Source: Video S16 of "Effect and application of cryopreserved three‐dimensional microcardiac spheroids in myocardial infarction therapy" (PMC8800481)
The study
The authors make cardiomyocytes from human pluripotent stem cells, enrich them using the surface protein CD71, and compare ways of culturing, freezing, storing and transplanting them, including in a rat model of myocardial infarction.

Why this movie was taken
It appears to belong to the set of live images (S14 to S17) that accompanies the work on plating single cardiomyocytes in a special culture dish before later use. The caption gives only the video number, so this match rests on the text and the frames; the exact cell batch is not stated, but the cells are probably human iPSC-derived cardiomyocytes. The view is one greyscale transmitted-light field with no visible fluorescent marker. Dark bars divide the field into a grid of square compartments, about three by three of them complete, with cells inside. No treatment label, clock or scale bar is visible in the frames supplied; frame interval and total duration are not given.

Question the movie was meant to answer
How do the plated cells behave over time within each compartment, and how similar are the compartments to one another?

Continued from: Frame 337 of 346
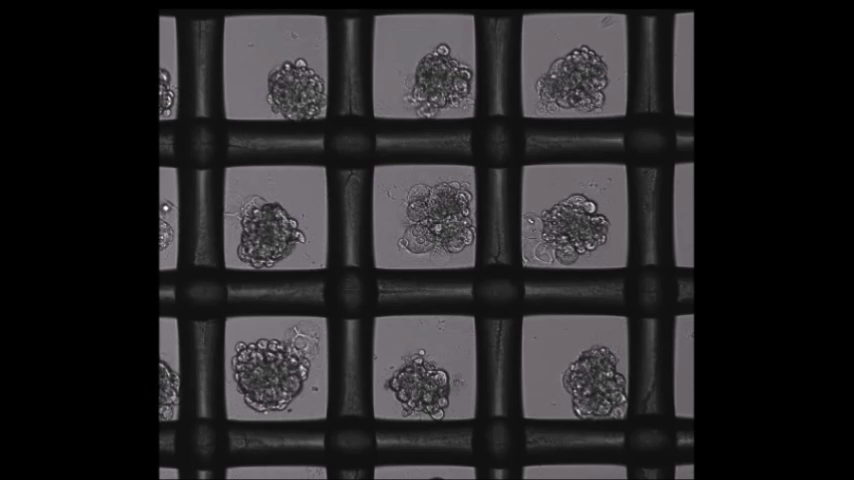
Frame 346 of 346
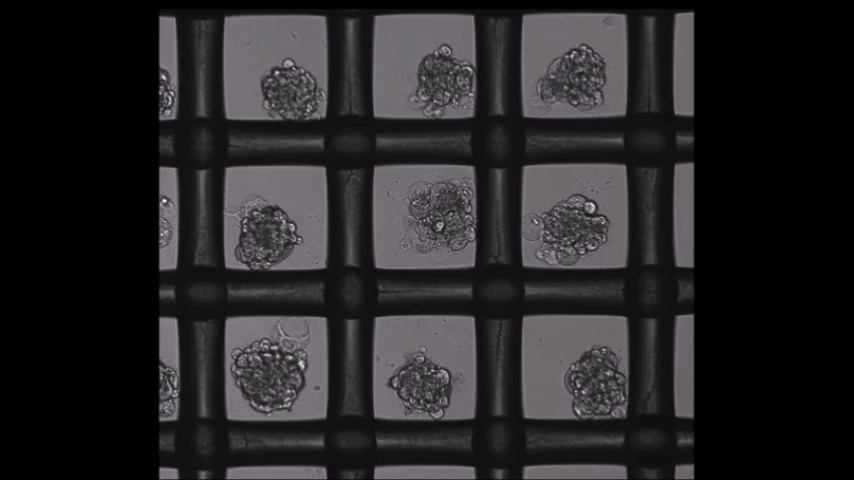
The cells end the movie as one main aggregate per compartment. The cores stay bound, probably by cadherins and cortical tension, while the thin-walled bodies around them are still changing. The lower-left balloon regains a crisp rim, and its Y-shaped inner wall now divides a broad, round bubble from a smaller ring below. Its overall size has hardly changed, so the ragged outline was probably a turn or focus effect, and the balloon has not ruptured for good. In the central compartment, the large lower lobe loses its crisp edge and fades into granular material, consistent with leakage or rupture of swollen cells, though a focus shift could contribute. Beside the centre-right core, one sphere rounds out while those below shrink to crumpled bodies near the mass.

The cores change little: the centre-left projecting cell draws back into a small bump, and the upper-left mass slides slightly off its side wall.

All nine compartments thus took the cell-cell route, without visible spreading, but they differ in compactness and apparent cell condition, the central one most. Viability and electrical coupling remain untested.

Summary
Cardiomyocytes separated into single cells and given little floor to grip can recover by binding one another. N-cadherin probably makes the contacts, and cortical actomyosin then shortens and rounds them; neither was imaged. In mammary and breast-cancer lines, spheroids likewise aggregate first and then compact, and blocking actin makes contacts less stable [PMC6361217]. Real time is unknown, so times are frame numbers; each image is held for three frames, giving about 116 time points. At frame 1 the cells were mostly separate and round, with some clumps. By frames 10-28 they had gathered into loose chains and networks. Covered floor fell from about 88% at frame 1 to 63% at 43, held near 61% to 118, then fell to 48% by 346. Neighbouring groups merged around frames 58-97, and most side chains were drawn in or folded down by about frame 142. Whole masses then turned and slid while rounding, which suggests weak floor grip. The upper-left mass folded its elbow just before frame 220. The lower-left crescent became ovoid by frame 292, and its near-circular face appeared near 316 as it tumbled. From about frame 80, pale, thin-walled spheres stood out on some masses, probably swollen or blebbing cells. By frame 346 each complete compartment held one main aggregate, with no visible spreading.

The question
The movie answers the question partly. The behaviour over time is clear: in all nine complete compartments, scattered cells gathered, merged and compacted into one main aggregate (frames 1, 43, 118, 220 and 346). The compartments share this outcome but not its pace or quality. Starting density differed at frame 1; the crowded lower-left cells contracted late yet formed one of the largest, roundest masses. The central aggregate stayed lobed, and the centre-right one, most compact near frame 220, broadened again and ended with thin-walled spheres along one side. Image-to-image movements were uncorrelated between compartments, so one shared flow does not explain the gathering, although local drift and settling may have helped early. One unlabelled field cannot establish reproducibility, viability, cardiomyocyte identity, beating or electrical coupling, and without a timescale no rate can be given. Video S17 of the same paper shows one aggregate in a similar grid twitching about ten times in 291 frames, so beating is plausible for such aggregates but is not shown for these.

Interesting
1. Large, thin-walled spheres change at aggregate surfaces. The lower-left one has inner partitions, shortens from about four to three cell diameters between frames 304 and 310, looks ragged at 331-337 and is crisp again by 346. They could be joined blebs, vacuolated cells or fluid-filled cysts, perhaps from dissociation stress. I am confident they exist, but unsure what they are. Membrane dye, propidium iodide and annexin V, with z-stacks and ROCK or caspase inhibitors, would separate these options.

2. The central group remains lobed and pale although its neighbours compact. It may contain more damaged cells, or non-cardiomyocytes with different adhesion; part of its paleness may come from lying at another height, since it dulls in one step near frame 163. The difference is clear, but its cause is a guess and this is one compartment. Retrieving aggregates for troponin T, N-cadherin and viability staining, across many compartments, would test it.

3. Bent aggregates hold their shape, then fold, as in the upper-left mass before frame 220. Cells may jam until tension overcomes resistance, although a mass tipping over could look similar, and the lower-left mass does seem to tumble near frame 316. My confidence is low. Three-dimensional imaging with sparsely labelled cells, with and without blebbistatin, would distinguish folding from turning.

